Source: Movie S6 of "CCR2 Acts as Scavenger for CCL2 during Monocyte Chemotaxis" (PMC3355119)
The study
The authors place freshly isolated primary human monocytes on glass-bottom dishes coated with poly-D-lysine and Matrigel, release fluorescent chemokine from a micropipette, and film the cells live to study chemotaxis and what happens to the chemokine and its receptor.

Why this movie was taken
It is a drug-treatment experiment. Monocytes were pretreated with 100 nM of the CCR2 antagonist BMS CCR2 22 (10 min according to the movie caption, 30 min in the methods) and filmed in its presence. The micropipette dispenses 100 nM CCL2-mCherry at constant backpressure. Single panel: grey is the transmitted-light (DIC) image, red is mCherry fluorescence, which reports the tagged chemokine (excitation 594 nm, emission 620–680 nm). Confocal microscope, 100× magnification, 37°C, one frame every 15 s; the printed clock (mm:ss) runs from 00:00 to 12:00. No scale bar is given.

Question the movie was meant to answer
With the CCR2 antagonist present, how do the monocytes behave in shape and position relative to the micropipette, and where, if anywhere, does red signal appear over time?

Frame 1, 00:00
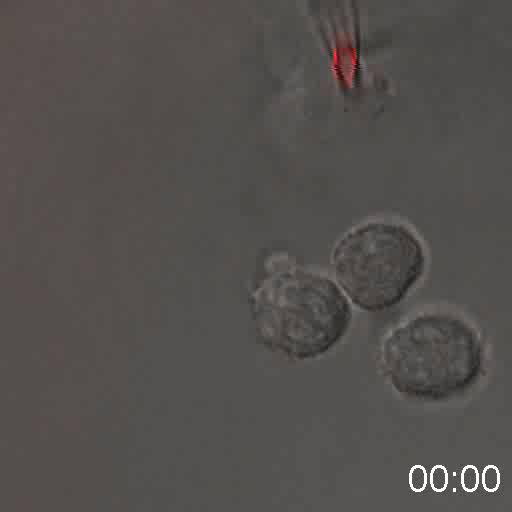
Human monocytes are blood leukocytes that find inflamed tissue by reading CCL2 through CCR2, a G-protein-coupled receptor on their surface. In other work, CCR2 feeds several pathways that promote migration, including PI3K and MAP kinases (PMC6923224), which end in actin assembly on the side facing the source. The cell polarises and crawls, while chemokine bound to its receptor can be internalised into endosomes. No single branch need be essential: in companion movies from this study, wortmannin-treated monocytes still polarise and take up CCL2-mCherry, and pertussis-toxin-treated ones still take it up. Here a micropipette supplies CCL2-mCherry to cells whose CCR2 should already be occupied by an antagonist, so the experiment asks whether shape change, migration and chemokine uptake all need a working CCR2.

At the start the three monocytes are unpolarised. All are rounded, none has a broad leading lamella or a tapering tail, and the two nearest the pipette touch along a short contact. One of these two has a rough edge and a small rounded protrusion, probably a bleb or a ruffle; a single frame cannot show whether it is a response to chemokine or the surface activity of a settling cell. CCL2-mCherry is clearly detectable only inside the pipette tip, about one and a half to two cell diameters from the two nearest cells, probably because the released chemokine dilutes below detection. The cells carry no distinct mCherry rim or puncta, so there is no visible binding or uptake yet, but this is only the baseline and does not yet show that the antagonist works.

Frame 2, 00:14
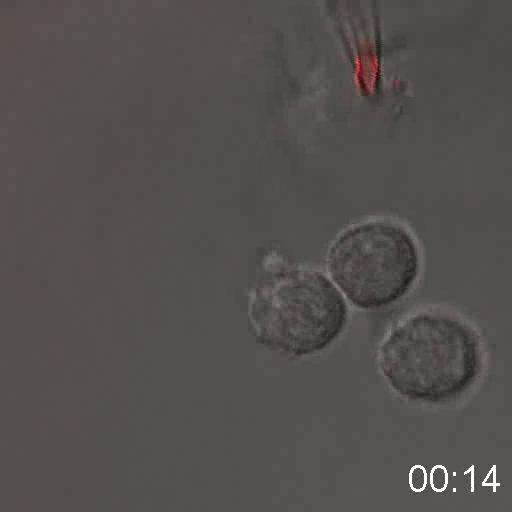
The monocytes remain unpolarised over these 14 seconds: all three stay round, and none extends a lamella toward the CCL2 source. They shift slightly, but together and by about the same amount, which fits drift of the field rather than crawling. The pipette moves much farther and separately, by about a quarter of a cell diameter and mostly sideways, so it or its holder has shifted and its changed distance from the cells should not be read as chemotaxis.

The rough-edged cell keeps its small protrusion, which looks somewhat more compact, and its surface folds are less distinct. This could be ordinary cortical actin remodelling or a slight change of focus, and shows no bias toward the chemokine. CCL2-mCherry stays concentrated in the pipette tip. A faint speck appears on material beside it, perhaps chemokine stuck to debris, but no cell gains a rim or puncta. This fits CCR2 blockade, but leukocyte polarisation commonly takes tens of seconds to minutes, so it is too early to tell.

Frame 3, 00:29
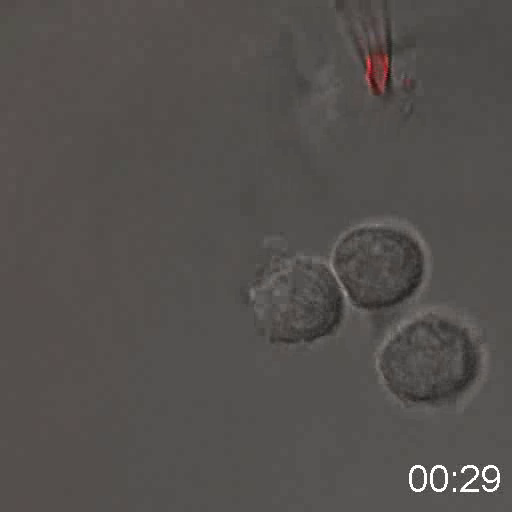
The rough-edged monocyte moves on its own, shifting its whole body by about an eighth of its diameter toward the side of the CCL2 source within 15 seconds, without polarising. Its lower margin, upper margin and protrusion all move the same way while the neighbour and the third cell hold their places, so drift does not explain it. The direction leaves room for a weak residual response to CCL2. However, it builds no lamella, and cortical contraction or rolling along its neighbour could move a loosely attached round cell just as far.

Its outer side, away from the neighbour, has become ragged with small pale lobes, and the earlier protrusion is fainter and less compact. Blebbing or ruffling of the actin cortex probably causes this, though a change in focus could contribute. This raggedness lies mostly on the side facing away from the pipette, so it looks more like basal or settling behaviour than a directed response.

The neighbour has broadened slightly and flattened where the two cells meet, probably by adhesion or pressing together. The third cell shows only minor changes in outline.

CCL2-mCherry remains in the pipette tip, and the faint speck moves with it, so that material probably clings to the pipette. No cell has a distinct mCherry rim or puncta. Surface motility is clearly possible with CCR2 antagonised, but 29 seconds is too short to judge chemotaxis.

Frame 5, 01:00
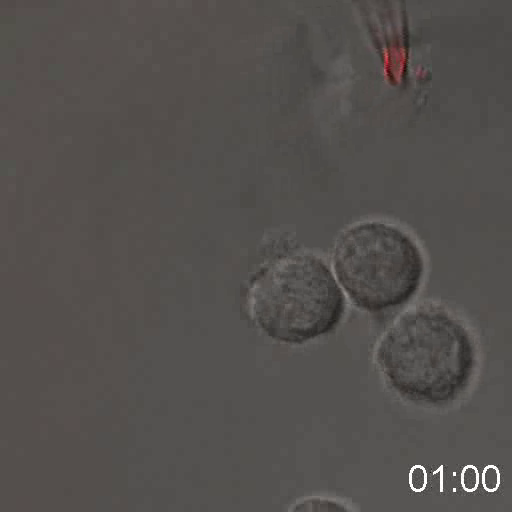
The rough-edged monocyte finishes its short move and rounds up rather than polarising. It continues toward the source side until 00:45, by then about a fifth to a quarter of its diameter from where it began, and goes no farther by 01:00. A cell starting to chemotax would be expected to keep going behind a leading edge, so this brief step looks more like resettling, though a weak, aborted response cannot be excluded. The cell has pulled in most of the lobes along its outer side and its lower margin is smoother. Its cortex probably retracted blebs or ruffles under actomyosin tension, so the raggedness was transient surface activity. A faint granular protrusion persists on its upper outer flank, perhaps a thin ruffle out of focus, but it does not point at the pipette.

The neighbour has gone from a broadened shape to nearly circular, and its flattened contact has relaxed, so the earlier flattening was not stable adhesive spreading. The third cell has shifted slightly toward this pair and its margin looks bumpier, without a lamella. A fourth, rounded cell has entered opposite the pipette; its visible edge shows no lamella, so flow or rolling could explain its arrival as easily as crawling.

No cell shows a distinct CCL2-mCherry rim or puncta. A minute without polarity fits CCR2 blockade, though the pipette now sits slightly farther away, which may weaken the gradient a little.

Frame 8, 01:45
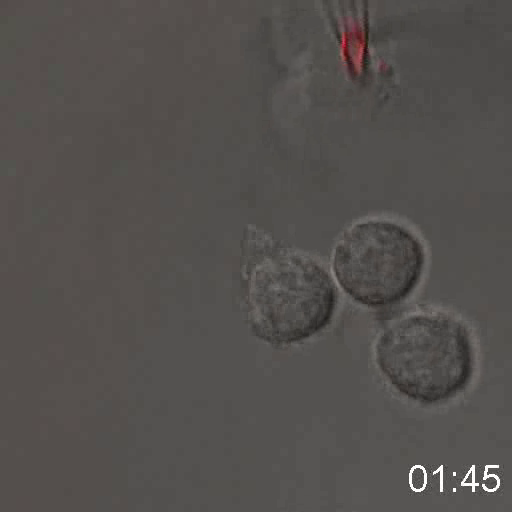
The rough-edged monocyte has resumed protruding. The faint granular patch on its upper outer flank has lengthened into a thin, ragged, pointed sheet, clearest in the last 30 seconds. Its body has narrowed and drawn back from the neighbour, so their contact is looser. Actin-driven ruffling probably extends the sheet while cortical tension pulls the body in, giving this cell a weak polarity and qualifying the earlier view that the cells were simply rounding up. The sheet lies on the pipette-facing half but leans well to one side of the source, so it looks more like spontaneous motility or spreading than chemotaxis.

The neighbour stays round and the third cell's bumpy margin has smoothed, with no lamella on either. The fourth cell has receded out of view within 45 seconds, so it never settled here; drift or crawling remains possible.

The pipette, not the cells, made the largest move. CCL2-mCherry still forms no cellular rim or puncta, consistent with blocked CCR2, though local dose is unknown.

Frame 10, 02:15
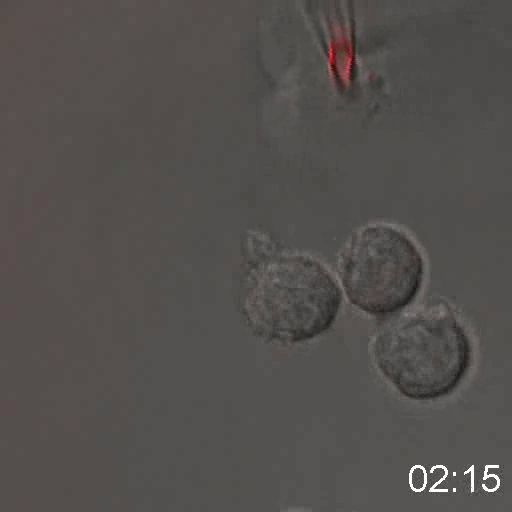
The monocytes keep ruffling, but the activity switches between cells instead of building into one stable front. The rough-edged cell's thin sheet has shortened into a compact, folded knob, while its body has widened back toward the neighbour and tightened their contact. Its weak polarity was therefore short-lived; actin probably built the sheet, which then folded back without adhering firmly enough to pull the cell forward.

The third cell, smooth-edged until now, raises a pale, pointed ruffle along its upper margin, most clearly in the last 15 seconds, as its gap to the neighbour closes. The ruffle is on the pipette-facing half, so a weak response to residual CCR2 signalling cannot be excluded, but contact with the neighbour or spontaneous ruffling could equally explain it. The neighbour has narrowed slightly and roughened on the side facing the rough-edged cell, without a lamella.

No cell crawls clearly toward the pipette, which has itself shifted slightly closer. CCL2-mCherry still forms no cellular rim or puncta, consistent with blocked binding and uptake.

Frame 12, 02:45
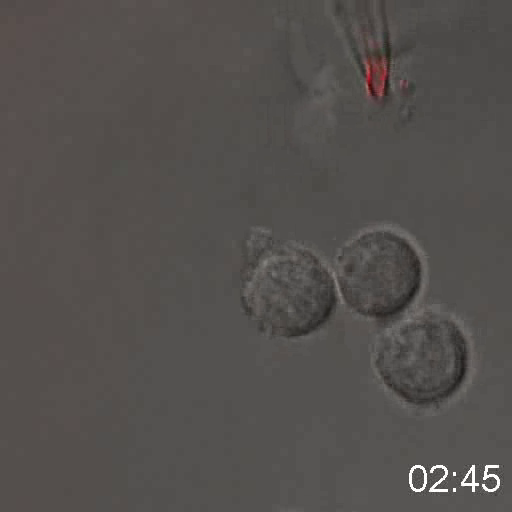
The third monocyte has abandoned its ruffle. The pale point on its pipette-facing margin collapsed within 15 seconds, and by 02:45 the cell is nearly circular again. Actin probably pushed the membrane up briefly without adhering, and cortical tension then drew it back. Sustained signalling through residual CCR2 would be expected to renew a protrusion facing the source, so this quick loss weakens that explanation without excluding it.

The rough-edged cell keeps its compact knob in the same place, well to the side of the source, while its body rounds up and shifts slightly toward the knob. Its neighbour has also regained a rounder outline, and the two stay pressed together along a narrow contact. The knob is therefore the only lasting asymmetry, and it has not become a leading lamella.

The pipette has shifted sideways and slightly closer, yet no cell turns or crawls toward it. CCL2-mCherry still forms no cellular rim or puncta, consistent with CCR2 blockade, although the dose reaching the cells remains unknown.

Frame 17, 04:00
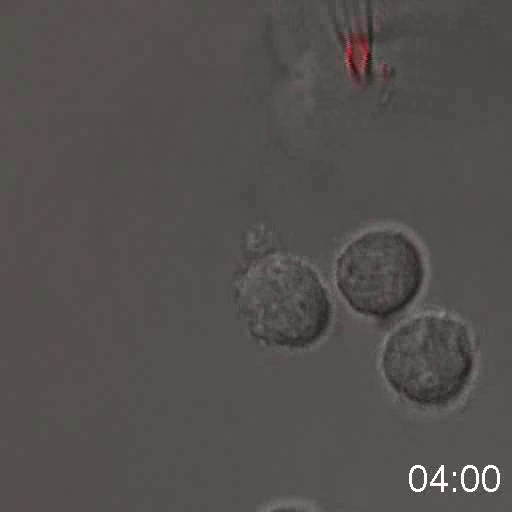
The rough-edged monocyte is pulling its body away from its own protrusion, and away from the CCL2 source. The knob stays almost in place while the body moves back, mostly in the last 30 to 45 seconds, leaving a thinner, paler link and opening a gap to the neighbour, which itself barely moves. Cortical tension probably rounds the body while the knob holds on to the Matrigel. That revises the earlier idea that this protrusion had not adhered, though it could also be a fragment being shed.

The third cell pushes out a small rounded lobe at 03:30 on the side facing away from the pipette. The lobe flattens into a ragged margin within 15 seconds and has largely gone by 04:00, as expected of a bleb, and a small ruffle sits on the opposite side. Such scattered activity points to spontaneous cortical dynamics rather than gradient sensing.

A rounded cell, possibly the fourth, reappears at the far edge. The pipette has moved slightly away, and no cell has a distinct CCL2-mCherry rim or puncta, still consistent with blocked CCR2.

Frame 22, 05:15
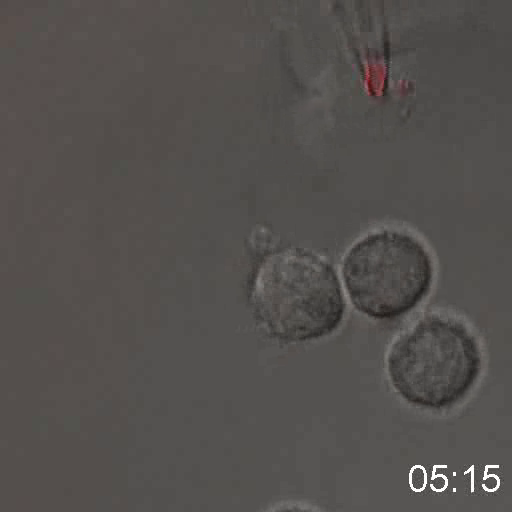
The rough-edged monocyte has closed the gap to its neighbour, and the two press together along a short, flattened contact by 05:15. Its body shifts more than the other cells do, mainly toward the neighbour and only slightly toward the CCL2 source, so cell-cell adhesion or cortical rounding explains the move better than chemotaxis. The knob stays almost in place relative to the other cells while its folded texture smooths into a small, round, vesicle-like body. This strengthens the idea of a bleb remnant or a fragment being shed, and weakens the adhesion-anchored ruffle, though the knob still lies against the cell.

The third cell briefly bears fine, spiky projections at 04:15, mostly on its pipette-facing half, but draws them in by 04:45 and becomes nearly circular. Residual signalling remains possible, but again no protrusion is stabilised.

The pipette has moved sideways and slightly closer. No cell builds a lamella or gains a distinct CCL2-mCherry rim or puncta after more than five minutes, which fits CCR2 blockade more firmly, although the delivered dose remains unknown.

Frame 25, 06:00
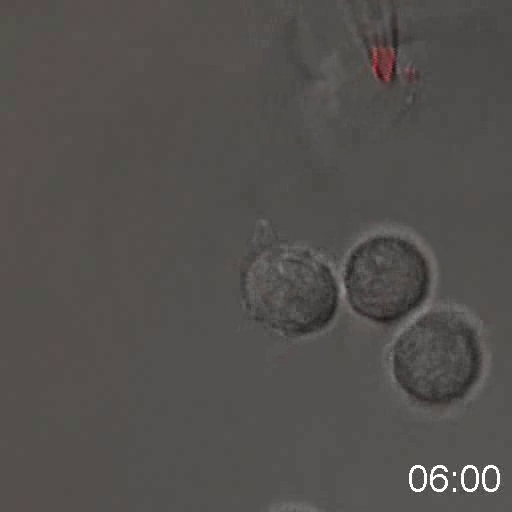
The rough-edged monocyte is still remodelling the knob, which now looks like part of the living cell. The knob stays round until 05:30, elongates by 05:45 and becomes a narrow cone with its base on the cell body by 06:00. This weakens the earlier idea of a fragment being shed; actin pushing or membrane tension between body and tip could draw it out. The body shifts slightly toward the cone and folds appear along its upper margin, while its flattened contact with the neighbour loosens to a narrow one, so that contact was not stable adhesion. The cone still does not broaden into a lamella.

The neighbour and third cell draw together, and the third flattens where they face each other, probably by adhesion or pressing. The third cell's tiny projection at 05:30, on the side away from the pipette, is gone within 15 seconds.

No cell crawls after the pipette, which has moved slightly away, or gains a distinct CCL2-mCherry rim or puncta. Six minutes without these responses fits CCR2 blockade.

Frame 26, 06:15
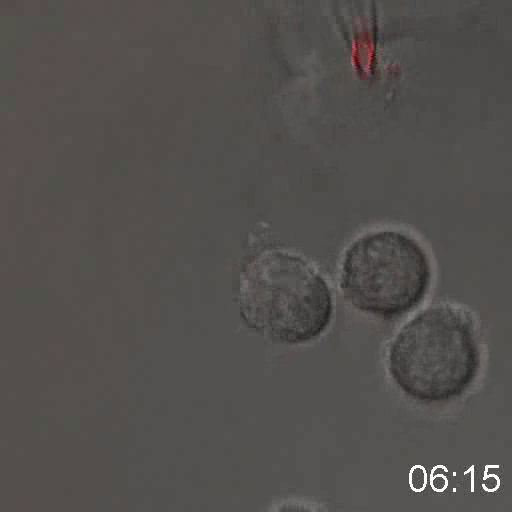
The rough-edged monocyte gives up its cone within 15 seconds. The narrow protrusion breaks into a pale, granular cluster of small lobes, with its tip almost in place while the body slips back, away from both the tip and the CCL2 source, and the gap to the neighbour widens slightly. Its actin core has probably collapsed or folded as cortical tension rounded the body, though a change of focus could add to the fragmented look. The cone was thus another short-lived shape of the same protrusion, not the start of a leading front.

The neighbour and third cell shift slightly toward the pipette, but the fourth cell at the far edge moves similarly, so shared drift explains this better than chemotaxis. The third cell roughens into a small ruffle on its outer, pipette-facing margin; residual signalling is possible, but its earlier ruffles there did not last.

The pipette has moved sideways without any cell turning after it. No cell shows a distinct CCL2-mCherry rim or puncta, still consistent with CCR2 blockade.

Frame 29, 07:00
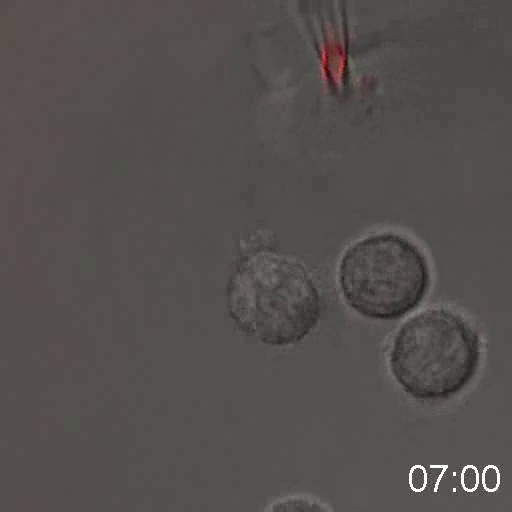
The rough-edged monocyte is separating from its neighbour and rounding up, still without polarising toward CCL2. The gap opens mainly by 06:30, to about a quarter of a cell diameter, then changes little, as if a weak cell-cell contact gave way and cortical tension carried the body sideways. A very faint, granular patch fills part of the gap beside the cell's upper flank from 06:30 to 07:00. It could be a thin membrane sheet or tether left stretched toward the neighbour, but it is close to the limit of what the image can show. The older granular protrusion moves less than the body and settles into a low, compact cluster of lobes above it, probably a ruffle folding back. By 07:00 this cell's upper surface shows more pale folds and its dark rim has faded. The other cells keep crisp rims, so its own surface or height has probably changed, but its body is no broader, so it is not clearly spreading.

The third cell largely withdraws the ruffle from its pipette-facing margin, another short-lived protrusion, and the neighbour becomes nearly circular. Although the pipette has moved sideways and slightly closer, no cell forms a lamella toward it or gains a distinct CCL2-mCherry rim or puncta. That continues to fit CCR2 blockade, with surface motility persisting.

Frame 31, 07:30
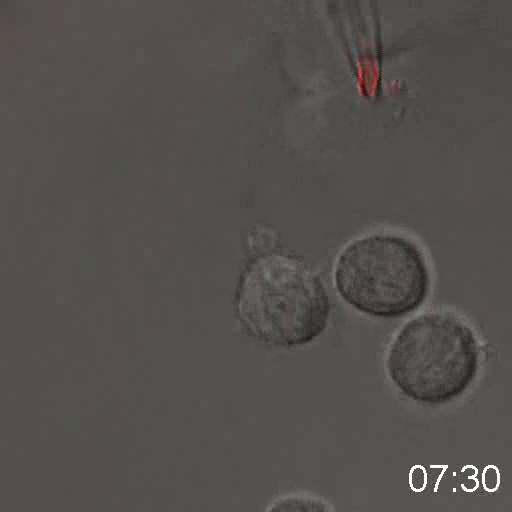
The rough-edged monocyte is reversing its separation from the neighbour, probably by remodelling its actin cortex and reaching out to the other cell. Its body moves steadily sideways through both 15-second steps, while the neighbour broadens slightly toward it, and most of the gap closes. By 07:30 a faint, pointed extension leaves its upper flank toward the neighbour. That flank also lies roughly on the source side, so weak residual signalling cannot be excluded, but the body gains almost no ground toward the pipette and no lamella forms. The old protrusion lags behind the body and gathers into a small round knob, much as it did around 05:15, so it keeps cycling between shapes.

The third cell raises a fine projection on its outer margin by 07:15, and it persists at 07:30, pointing sideways rather than at the source. The pipette has shifted sideways again, and no cell turns after it. No cell shows a distinct CCL2-mCherry rim or puncta, still consistent with CCR2 blockade.

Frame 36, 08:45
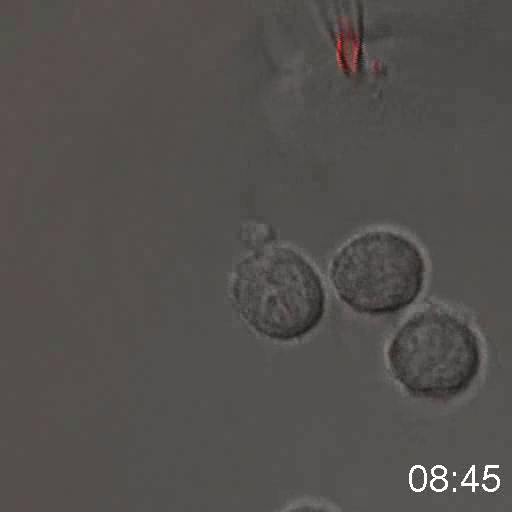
The rough-edged monocyte withdraws the faint extension it had sent toward its neighbour within 15 seconds and settles into a smoother oval. Cortical tension has probably drawn its small protrusions back in; tiny spikes on its outer margin come and go until about 08:15. Its crisp rim returns and the pale surface folds fade, so the loss of rim at 07:00 was reversible and not the start of spreading, although focus may contribute. The curved structure now seen inside could be its nucleus or a remaining fold. It narrows the gap to its neighbour by 08:00, then largely holds that spacing, and the small knob persists beside the body.

The third cell replaces its fine outer projection with a shifting, angular ruffle. By 08:45 its margin facing the neighbour is ragged and its opposite margin has flattened, activity too scattered to suggest gradient sensing.

The pipette moves away, and no cell polarises, follows it or gains a distinct CCL2-mCherry rim or puncta. This still fits CCR2 blockade, though the retreating source may also lower the dose.

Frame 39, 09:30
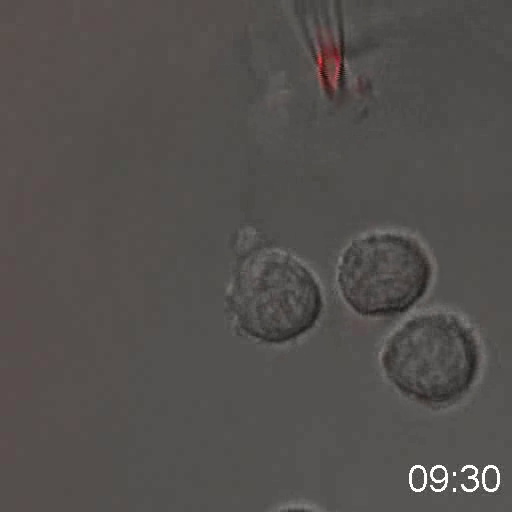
The rough-edged monocyte and its neighbour are moving apart again, gradually over the 45 seconds. Both contribute, shifting sideways in opposite directions, the rough-edged cell by at least as much as the neighbour, and neither gains clear ground on the CCL2 source. Loose cell-cell contact or passive shifting therefore explains the separation better than chemotaxis. As the gap widens, the neighbour's margin facing the rough-edged cell becomes darker and more uneven, probably from local folding of its cortex, and a small dark spot appears just inside it by 09:00, perhaps a fold closing into a vesicle.

The rough-edged cell roughens along its outer flank, where small lobes reappear by 09:15 and remain at 09:30. They probably reflect renewed blebbing or ruffling, and they point well away from the source. Its knob persists but becomes smaller. The third cell has pulled in its ragged margin by 09:00 and ends with a blunt corner on its side toward the rough-edged cell, not a lamella.

The pipette has come back closer, yet no cell polarises toward it or gains a distinct CCL2-mCherry rim or puncta. This adds support for CCR2 blockade, although the dose reaching the cells is still unknown.

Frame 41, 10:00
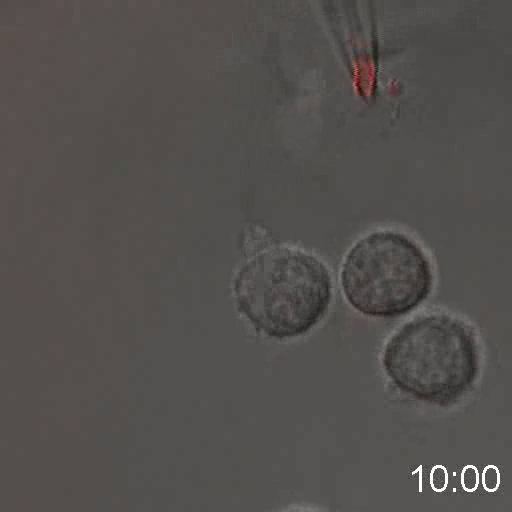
The rough-edged monocyte is closing in on its neighbour again, mostly in the last 15 seconds. It also rounds up and pulls in most of the lobes on its outer flank, leaving only short spikes, so cortical tension has probably ended another round of ruffling. The pipette moved sideways in the same direction, so weak guidance cannot be excluded, but this cell has made similar moves before and forms no lamella. Its knob spreads into a granular, roughly triangular cluster and this time travels with the body, which supports continued attachment.

The neighbour becomes nearly circular by 09:45, so most of the unevenness at 09:30 was transient folding. The small dark spot just inside that margin remains at 10:00, as a closed fold or vesicle might, though it carries no visible mCherry. The third cell raises thin, pale ruffles by 09:45 on its side away from the source, and one remains at 10:00, without the cell moving.

The cells carry no distinct CCL2-mCherry rim or puncta; any faint tint inside them is no clearer than the uneven background. Ten minutes of undirected activity still fits CCR2 blockade, with delivered dose unknown.

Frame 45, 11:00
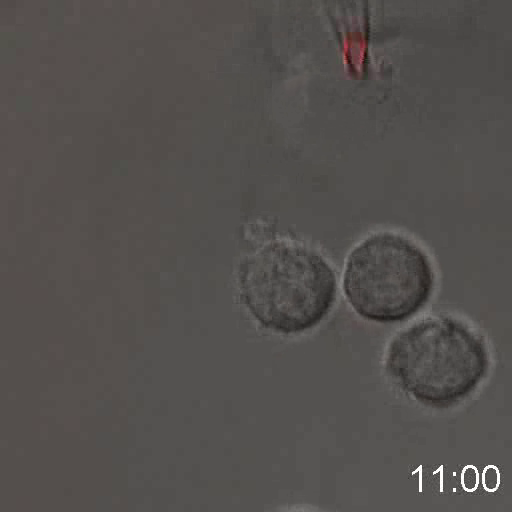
The rough-edged monocyte meets its neighbour again, mostly by 10:15 as both shift toward each other, and they remain nearly touching at 11:00. Its outer flank then loses its crisp rim and turns grainy, while small ruffles appear along its upper margin from 10:30, next to the knob, which breaks into a ragged cluster. Actin-driven ruffling has probably restarted, although focus could soften the rim. The upper ruffles lie partly on the source side and the body edges slightly that way, so residual signalling is possible, but no lamella follows.

The third cell becomes angular at 10:15, then rounds up by 10:30. By 11:00 it has folds on its margin facing the neighbour and a small shelf on its side toward the rough-edged cell, so its activity has moved around the cortex without choosing a front. The neighbour stays round.

The pipette backs away and no cell follows. No CCL2-mCherry rim or puncta appear, still consistent with CCR2 blockade, though the retreat may lower the dose.

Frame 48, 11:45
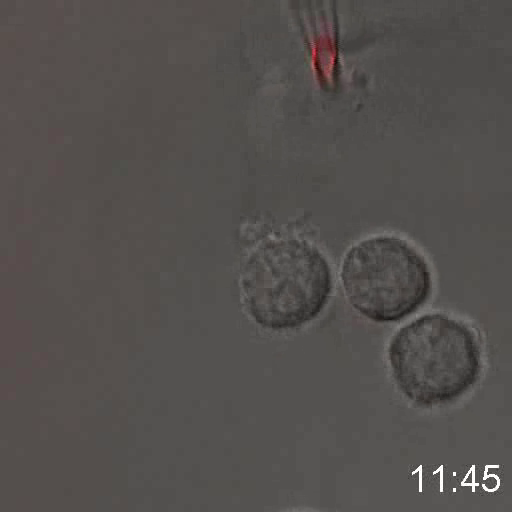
The rough-edged monocyte is building its most source-facing protrusion yet, but still without a lamella. Small lobes spread gradually from the old knob along its upper margin and form a loose, granular crest by 11:45. Actin-driven ruffling or blebbing probably builds it. The pipette has moved closer and more nearly in line with this side, so weak residual signalling is possible, but the ruffling began before this move. The body rounds up and barely advances, and its gap to the neighbour widens slightly.

The third cell turns the folds near its neighbour into a ring around a dark spot by 11:15, which shifts inward by 11:30 and fades by 11:45. This could be a ruffle closing into a macropinocytic cup, or simply a collapsing fold. The cell also draws in its shelf and becomes nearly circular, with only a tiny ruffle on its outer margin.

No distinct CCL2-mCherry rim or puncta appear, even at these folds. Nearly twelve minutes of unstable ruffling without chemotaxis or visible uptake fits CCR2 blockade, though this movie alone cannot confirm the dose delivered.

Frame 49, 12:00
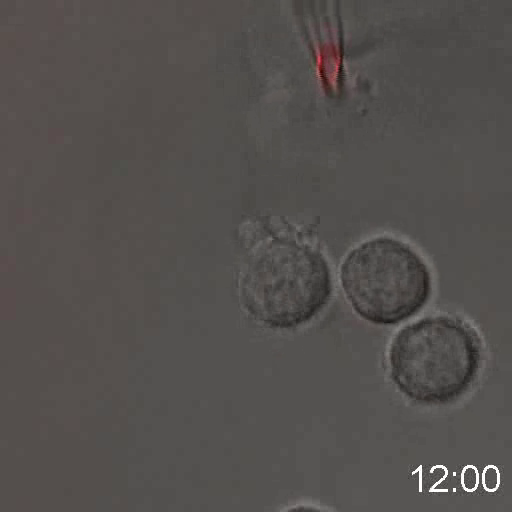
The rough-edged monocyte ends the movie still ruffling without forming a leading edge. Its granular crest reorganises within 15 seconds into broader folds and a pale rounded lobe, probably through actin ruffling or blebbing, while its outer flank smooths and its body stays in place. The crest remains on the source-facing half, so weak residual signalling is possible, but it produces no traction toward the pipette, which has itself moved slightly closer.

The third cell's tiny ruffle spreads into a thin, uneven fringe along its upper outer margin as its lower margin rounds up; the neighbour stays nearly circular. The fourth cell moves farther into view, toward the group, while the others barely shift, so shared drift does not explain it. Only its smooth edge is visible, so crawling and rolling cannot be told apart.

Over twelve minutes no fully visible monocyte polarises stably, migrates to the pipette or gains a distinct CCL2-mCherry rim or puncta. In the study's companion movie, untreated monocytes given the same stated 100 nM CCL2-mCherry ruffle within about a minute of the pipette's arrival, and several polarise and carry puncta by about three to four minutes. The contrast supports CCR2 blockade suppressing directed responses and uptake while sparing surface motility, although only three cells are followed here and the dose that reached them is not measured.

